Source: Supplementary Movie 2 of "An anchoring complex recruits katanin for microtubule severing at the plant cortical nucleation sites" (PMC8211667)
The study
The authors film live Arabidopsis thaliana cells, normal and mutant, to test what the proteins Msd1 and Wdr8 and the microtubule-severing enzyme katanin do at sites where new (daughter) microtubules form on existing (mother) ones. In other organisms Msd1 and Wdr8 form a complex.

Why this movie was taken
It looks at Msd1a in a wdr8 mutant, for comparison with wild type. It shows the cortex of a cotyledon pavement cell. Magenta is Msd1a-GFP, expressed from its native promoter; green is microtubules (mCherry-TUB6). Single merged panel, confocal, one image every 2 s; the printed clock runs from -10 s to 82 s, with 0 s set at the start of microtubule nucleation at the followed site. The outlined arrowhead points to that site. Yellow and white filled triangles mark the plus and minus ends of the daughter microtubule. Scale bar 2 µm.

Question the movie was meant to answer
In a cell lacking Wdr8, how does Msd1a-GFP signal behave at a site of branching microtubule nucleation, and what does the daughter microtubule do?

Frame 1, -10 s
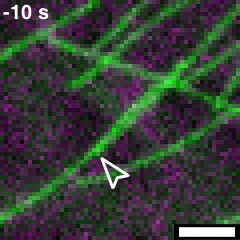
Just beneath the plasma membrane of this cotyledon pavement cell lies a cortical microtubule array, which in plants is built without centrosomes and helps guide cellulose deposition. From other work, new microtubules arise mostly when γ-tubulin ring complexes, recruited by augmin, dock on the side of an existing mother microtubule and template a daughter, either at roughly 40° or parallel to it. The daughter's plus end grows away while its minus end stays capped at the branch point, until katanin severs it there and frees it to move by treadmilling. Msd1 and Wdr8 form a complex in other organisms, where they act at microtubule minus ends and organizing centres. Removing Wdr8 therefore tests whether Msd1a-GFP can still reach a nucleation site, and whether the daughter is still anchored and released normally.

Ten seconds before nucleation, the mother microtubule at the marked site runs unbroken, and mCherry-TUB6 shows no daughter there. Brighter stretches along it and its neighbours probably represent bundles or crossovers. Msd1a-GFP forms no distinct spot on the mother at that site; its signal is weak and grainy across the cortex, with a diffuse patch beside the same microtubule farther along. In such noise, a few molecules at the site could go undetected.

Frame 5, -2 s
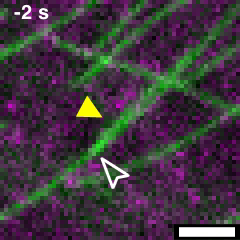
The daughter microtubule is just emerging from its mother, although the authors' clock puts nucleation 2 s later. At -10 s the mother is narrow and even ahead of the marked site. From about -4 s mCherry-TUB6 broadens it on one side only, within roughly 0.7 µm of the site, while the opposite edge stays put. By -2 s the bulge is stronger, on the side where the authors mark a plus end. A short daughter still hugging its mother would look like this; the two are not yet separate lines, so the branch angle cannot be read.

Msd1a-GFP forms no spot at the site, where its signal stays at the cortical background. Its patch beside the mother farther along becomes somewhat more punctate, yet it lies away from the site and may be background.

Elsewhere, a short segment near a crossover fades by about -4 s, probably a microtubule shrinking after catastrophe, so the array keeps turning over.

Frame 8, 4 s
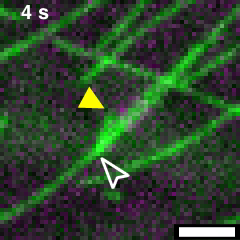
The mother microtubule now carries a clearly visible daughter, which is growing away as a shallow branch. The one-sided bulge widens by 2 s, and by 4 s mCherry-TUB6 forms a wedge whose outer edge leaves the mother at roughly 25° and ends about 1.4 µm from the site. Neighbouring microtubules brighten too, probably from a focus shift, so the wedge's shape is better evidence of new polymer than its intensity. The base stays at the site, as expected if a γ-tubulin complex still holds the minus end.

Cortical plus ends usually add only a few tenths of a micrometre in 4 s, so much of this polymer must predate 0 s, as the earlier bulge suggests.

Msd1a-GFP forms no distinct spot at the branch base, though the daughter forms anyway. Pale overlap persists on the mother farther along, away from the site. Because GFP signal drops across the whole cortex, weak recruitment could be missed.

Below the site, a second short microtubule has appeared since about -2 to 0 s, roughly 0.5 µm from the end of a neighbouring one.

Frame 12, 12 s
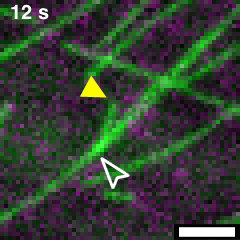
The daughter microtubule is elongating at its plus end while its base stays put on the mother, so minus-end anchoring holds 12 s after nucleation, with no sign of release. mCherry-TUB6 resolves the earlier wedge into a thin branch separated from the mother by a dark gap, still at roughly 25–30°. The tip advances about 0.4 µm in 8 s, near 3 µm/min, an ordinary cortical plus-end rate, bringing the daughter to about 1.8 µm.

Msd1a-GFP still forms no distinct spot at the branch base. A diffuse patch beside the mother lies farther along, away from the nucleation site, and is probably background.

Nearby, the new short microtubule lengthens from one end while its other end stays fixed. A transverse microtubule slowly loses about 0.5 µm from one end, probably minus-end depolymerisation because catastrophe is usually much faster.

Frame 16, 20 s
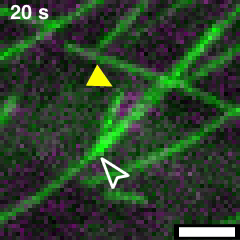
The daughter microtubule keeps growing at its plus end while its minus end stays on the mother, so both nucleation and at least 20 s of attachment have occurred without visible Msd1a recruitment. The mCherry-TUB6 tip advances about 0.5 µm in 8 s (3–4 µm/min), bringing the daughter to roughly 2.2 µm at 20–25° to its mother. The base remains continuous with the mother and no gap opens, so it has not been released. In other Arabidopsis work the Msd1–Wdr8 complex stabilises such branches, which come apart readily without it [PMC10095862]; here something else, probably the γ-tubulin complex, still holds the base.

Msd1a-GFP forms no distinct spot at the base. A patch persists in the gap between daughter and mother, more than 1 µm from the nucleation site, so it is probably unrelated cytoplasmic signal, though GFP noise could still hide a few molecules.

Nearby, a microtubule crossing the transverse one loses its protruding end back to the crossover by about 18 s, then fades beyond it. At nearly 1 µm in 6 s, this fits plus-end catastrophe. The short microtubule below the site adds about 0.5 µm.

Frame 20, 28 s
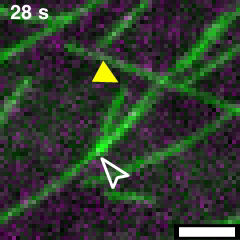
The daughter microtubule stays attached to its mother, but its plus-end growth has slowed. The mCherry-TUB6 tip gains only about 0.1–0.3 µm in 8 s (1–2 µm/min), reaching roughly 2.4 µm. This could be normal growth variability or a brief pause; a dim tip limits precision. Its base remains continuous with the mother at the same place, giving no sign of release at 28 s.

Msd1a-GFP still forms no lasting spot at the base. The patch between daughter and mother disperses by about 24 s while the daughter persists, which supports reading it as unrelated cytoplasmic signal.

The mother thins toward the transverse crossover, and a dim gap opens just beyond it by 28 s, while a single faint line still spans it. One member of a bundle is probably depolymerising after severing at the crossover. In other Arabidopsis work katanin reaches crossovers without Msd1–Wdr8 [PMC10095862], so this mutant could still cut there, but katanin is not imaged.

A separate microtubule extends about 0.8–0.9 µm over the same interval, so the daughter's slowdown is not shared across the cortex.

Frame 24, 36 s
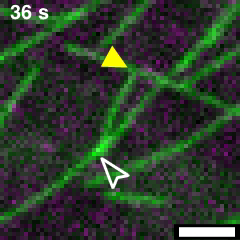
The daughter microtubule has resumed brisk plus-end growth and reached the transverse microtubule. Its mCherry-TUB6 tip gains about 0.7 µm in 8 s (roughly 5 µm/min), most of it after 32 s, for a length near 3.1 µm. Averaged with the slower interval before, the rate is about 3.5 µm/min, so that slowdown was a brief pause or an underestimate from the dim tip. The two microtubules meet at a steep angle. In other plant cells, such encounters usually end in crossover, less often in catastrophe [PMC4715342]; neither is visible yet.

The base stays joined to the mother at 36 s, with no sign of release, and still carries no distinct Msd1a-GFP spot. A faint GFP patch recurs beside the transverse microtubule, over 3 µm from the site, so it says little about recruitment there.

The mother's bundled partner now shrinks from both sides of the gap at the crossover: one part back toward the site, the other away from it. Severing there would explain this, though it is not seen directly. By 34 s a new bright stretch also starts about 0.6 µm beyond the crossover and lengthens away from it, probably a fresh microtubule growing along the mother.

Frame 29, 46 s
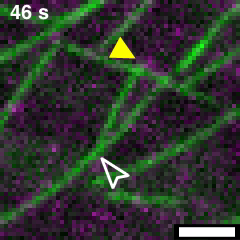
The daughter microtubule is engaging the transverse microtubule, and its steep encounter has not triggered catastrophe by 46 s. A compact mCherry-TUB6 overlap forms where they meet from about 42 s, as expected if the tip is crossing. The authors' plus-end mark moves about 0.4 µm in 10 s, but no polymer is clear beyond the junction, so a brief stall is also possible.

The daughter's base remains continuous with the mother and lacks a distinct Msd1a-GFP spot. The tubulin overlap there dims by about 40 s without a gap opening, because the mother's bundled partner has now shrunk back almost to the site; it is not evidence of release. A GFP patch persists beside the transverse microtubule, but over 3 µm from the nucleation site.

Beyond the crossover, the new stretch on the mother lengthens away from the junction by nearly 1 µm (4–5 µm/min) while its near end stays fixed, which fits plus-end growth of a parallel microtubule. The remnant of the old partner farther out disappears from view. A microtubule to the daughter's left grows about 1.2 µm (roughly 7 µm/min) and reaches a neighbouring bundle. Tubulin supply therefore isn't limiting growth.

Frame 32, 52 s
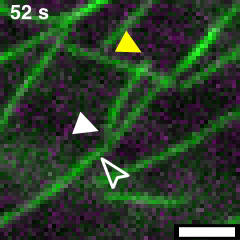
The daughter microtubule is being released from its mother about 50 s after nucleation. At 48 s its base still joins the branch site. By 50 s the authors mark a free minus end, and by 52 s mCherry-TUB6 has gone from the basal part of the daughter, with the end about 0.8 µm from the site while the mother remains. The gap opens within about 4 s. Katanin is a doubtful cause: in other Arabidopsis work its recruitment to nucleation sites requires Msd1–Wdr8, and without the complex daughters detach spontaneously [PMC10095862]. Loss of the whole minus end from its γ-tubulin complex is therefore likelier, but this movie images neither protein and would look the same after a cut.

Msd1a-GFP forms no distinct spot at the base beforehand, so in this event release happened without detectable recruitment; one event cannot tell whether release is earlier or later without Wdr8. The GFP patch near the junction weakens by 52 s.

The plus-end mark advances about 0.3 µm, and faint polymer now lies past the transverse microtubule, favouring crossover. That transverse microtubule loses its end beyond the mother between 46 and 50 s, probably by catastrophe. The parallel microtubule beyond the mother's crossover keeps lengthening.

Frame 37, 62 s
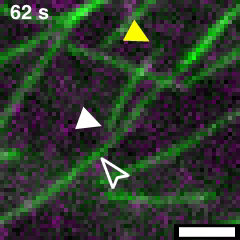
The daughter microtubule is now free of its mother and behaves as a hybrid treadmill: its plus end grows while its exposed minus end slowly loses subunits. The authors' minus-end mark moves about 0.2 µm farther from the branch site in 10 s (just over 1 µm/min), and mCherry-TUB6 no longer bridges the daughter's base to the site, while the mother there stays intact. This confirms release. It does not show the mechanism, since a detached and a severed minus end would both lose subunits this way.

The plus-end mark advances about 0.5 µm (3 µm/min), with faint polymer beyond the transverse microtubule, so the daughter has probably crossed it. Gain exceeds loss, so the daughter still lengthens slightly.

Msd1a-GFP forms no distinct spot at either the vacated site or the free minus end. Pale overlap just past the crossing by 60–62 s lies far from both and may be background.

The short microtubule below the site adds nearly 0.9 µm. The parallel microtubule beyond the mother's crossover also extends, while the gap before its fixed near end persists.

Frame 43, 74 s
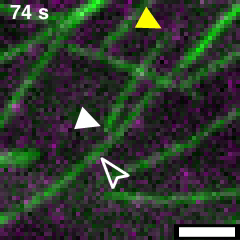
The released daughter microtubule now gains length almost only at its plus end, because its free minus end has paused. The authors' minus-end mark stays put for 12 s, about 1 µm from the branch site, so the earlier slow loss was intermittent. Plant minus ends often alternate slow shortening with pauses, and this one may be temporarily stabilised, though by what isn't visible.

The plus-end mark advances about 0.6 µm (3 µm/min). mCherry-TUB6 now traces a faint line more than 1 µm beyond the transverse microtubule, confirming that the daughter crossed it without catastrophe.

Msd1a-GFP forms no lasting spot at the free minus end or the vacated site. The pale overlap past the crossing is gone by 66–68 s while the daughter persists, which favours background, although GFP dims cell-wide then. A GFP dot on a microtubule to the daughter's left has kept one position since about -8 s, before that microtubule grew past it, so it is probably an immobile particle at the cortex.

The short microtubule below the site grows nearly another 1 µm and leaves the imaged area, so polymerisation continues nearby.

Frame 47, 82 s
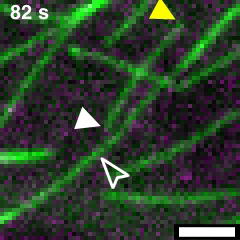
The released daughter microtubule keeps lengthening from its plus end alone, because its minus end remains paused. The authors' minus-end mark has now held its position for 20 s, about 1 µm from the branch site, while their plus-end mark advances about 0.6 µm in 8 s (4–5 µm/min). mCherry-TUB6 traces the daughter roughly 2 µm past the transverse microtubule, for a total near 4.5 µm. Crossing therefore did not impede growth, and release left a viable, independent array member.

Msd1a-GFP still forms no distinct spot at the vacated site or free minus end. The immobile dot on the microtubule to the daughter's left persists through 82 s; since it was there before that microtubule, it is unlikely to mark a minus end, but it shows that a spot of that brightness would have been detectable at the site.

Overall, this event without Wdr8 supports nucleation, attachment for about 50 s and release without detectable Msd1a recruitment. Whether that release came early or late requires many events in both genotypes.

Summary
In this cotyledon pavement cell, the cortical array adds new microtubules by nucleating them on existing ones. At -10 s mCherry-TUB6 shows an unbranched mother. From about -4 s the mother broadens on one side next to the site, and by 4 s a daughter about 1.4 µm long diverges as a shallow branch, so growth began slightly before the authors' 0 s. Its plus end grows at an average of about 3 µm/min, with slower spells, while its base stays on the mother, presumably held by a γ-tubulin complex. It reaches about 1.8 µm at 12 s and meets a transverse microtubule at 36 s. After a possible brief stall, it crosses; polymer is clear beyond the junction by 74 s.

At about 50 s the minus end separates from the intact mother. In other Arabidopsis work katanin recruitment to nucleation sites needs Msd1–Wdr8, and daughters detach spontaneously without the complex [PMC10095862], so detachment is likelier than severing here, although neither is imaged. The minus end shortens slightly, then pauses about 1 µm from the branch site from 62 to 82 s. Plus-end growth continues, making a free daughter about 4.5 µm long. Msd1a-GFP never forms a distinct spot at the site.

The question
Without Wdr8, Msd1a-GFP showed no detectable accumulation at the branch site before nucleation, during attachment or at release; its signal there stayed at background throughout. In the companion wild-type movie a bright Msd1a-GFP spot appears at the branch and stays until the daughter separates about 120 s later. In this mutant cell the daughter still formed, grew from an anchored base, and detached at about 50 s. Frames at -10, 12, 36 and 52 s show the missing spot; 52 and 82 s show the separated minus end.

The movie answers the question for this event, and with its wild-type partner it supports Wdr8 being needed for stable Msd1a recruitment. Weak GFP could still hide a few molecules, and one event per genotype cannot show whether release is generally earlier, later or rarer without Wdr8.

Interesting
1. A bundled partner along the mother breaks up from the transverse crossover outward at 26–30 s, one part shrinking back to near the site by about 42 s. By 34 s a new microtubule starts about 0.6 µm beyond the crossover and grows along the mother at 4–5 µm/min. The sequence is clear; severing by katanin at the crossover and parallel nucleation are inferred. Imaging katanin and a γ-tubulin complex reporter in wdr8 would test both.

2. A short microtubule below the site, absent at -10 s, appears at about -2 to 0 s and lengthens from one end to over 4 µm, leaving the imaged area by about 72 s. Its other end hardly moves. No mother lies under it, so it may be one of the few percent of nucleations that occur away from microtubules [PMC4203123]; however, a neighbouring microtubule ends only about 0.5 µm away, so a branch that came loose early is possible. A γ-tubulin complex reporter in wdr8 and wild type would tell.

3. Msd1a-GFP forms a dim dot to the daughter's left that keeps one position from about -8 to 82 s, and a microtubule grows past it only later. It is probably an immobile particle rather than Msd1a at a minus end; GFP-free plants would test for autofluorescence.

4. The released minus end stays paused for 20 s, suggesting stabilisation. The pause is fairly certain, its cause unknown. Minus-end tracking with SPR2, a known plant minus-end stabiliser [PMC10756542], could test this across genotypes.

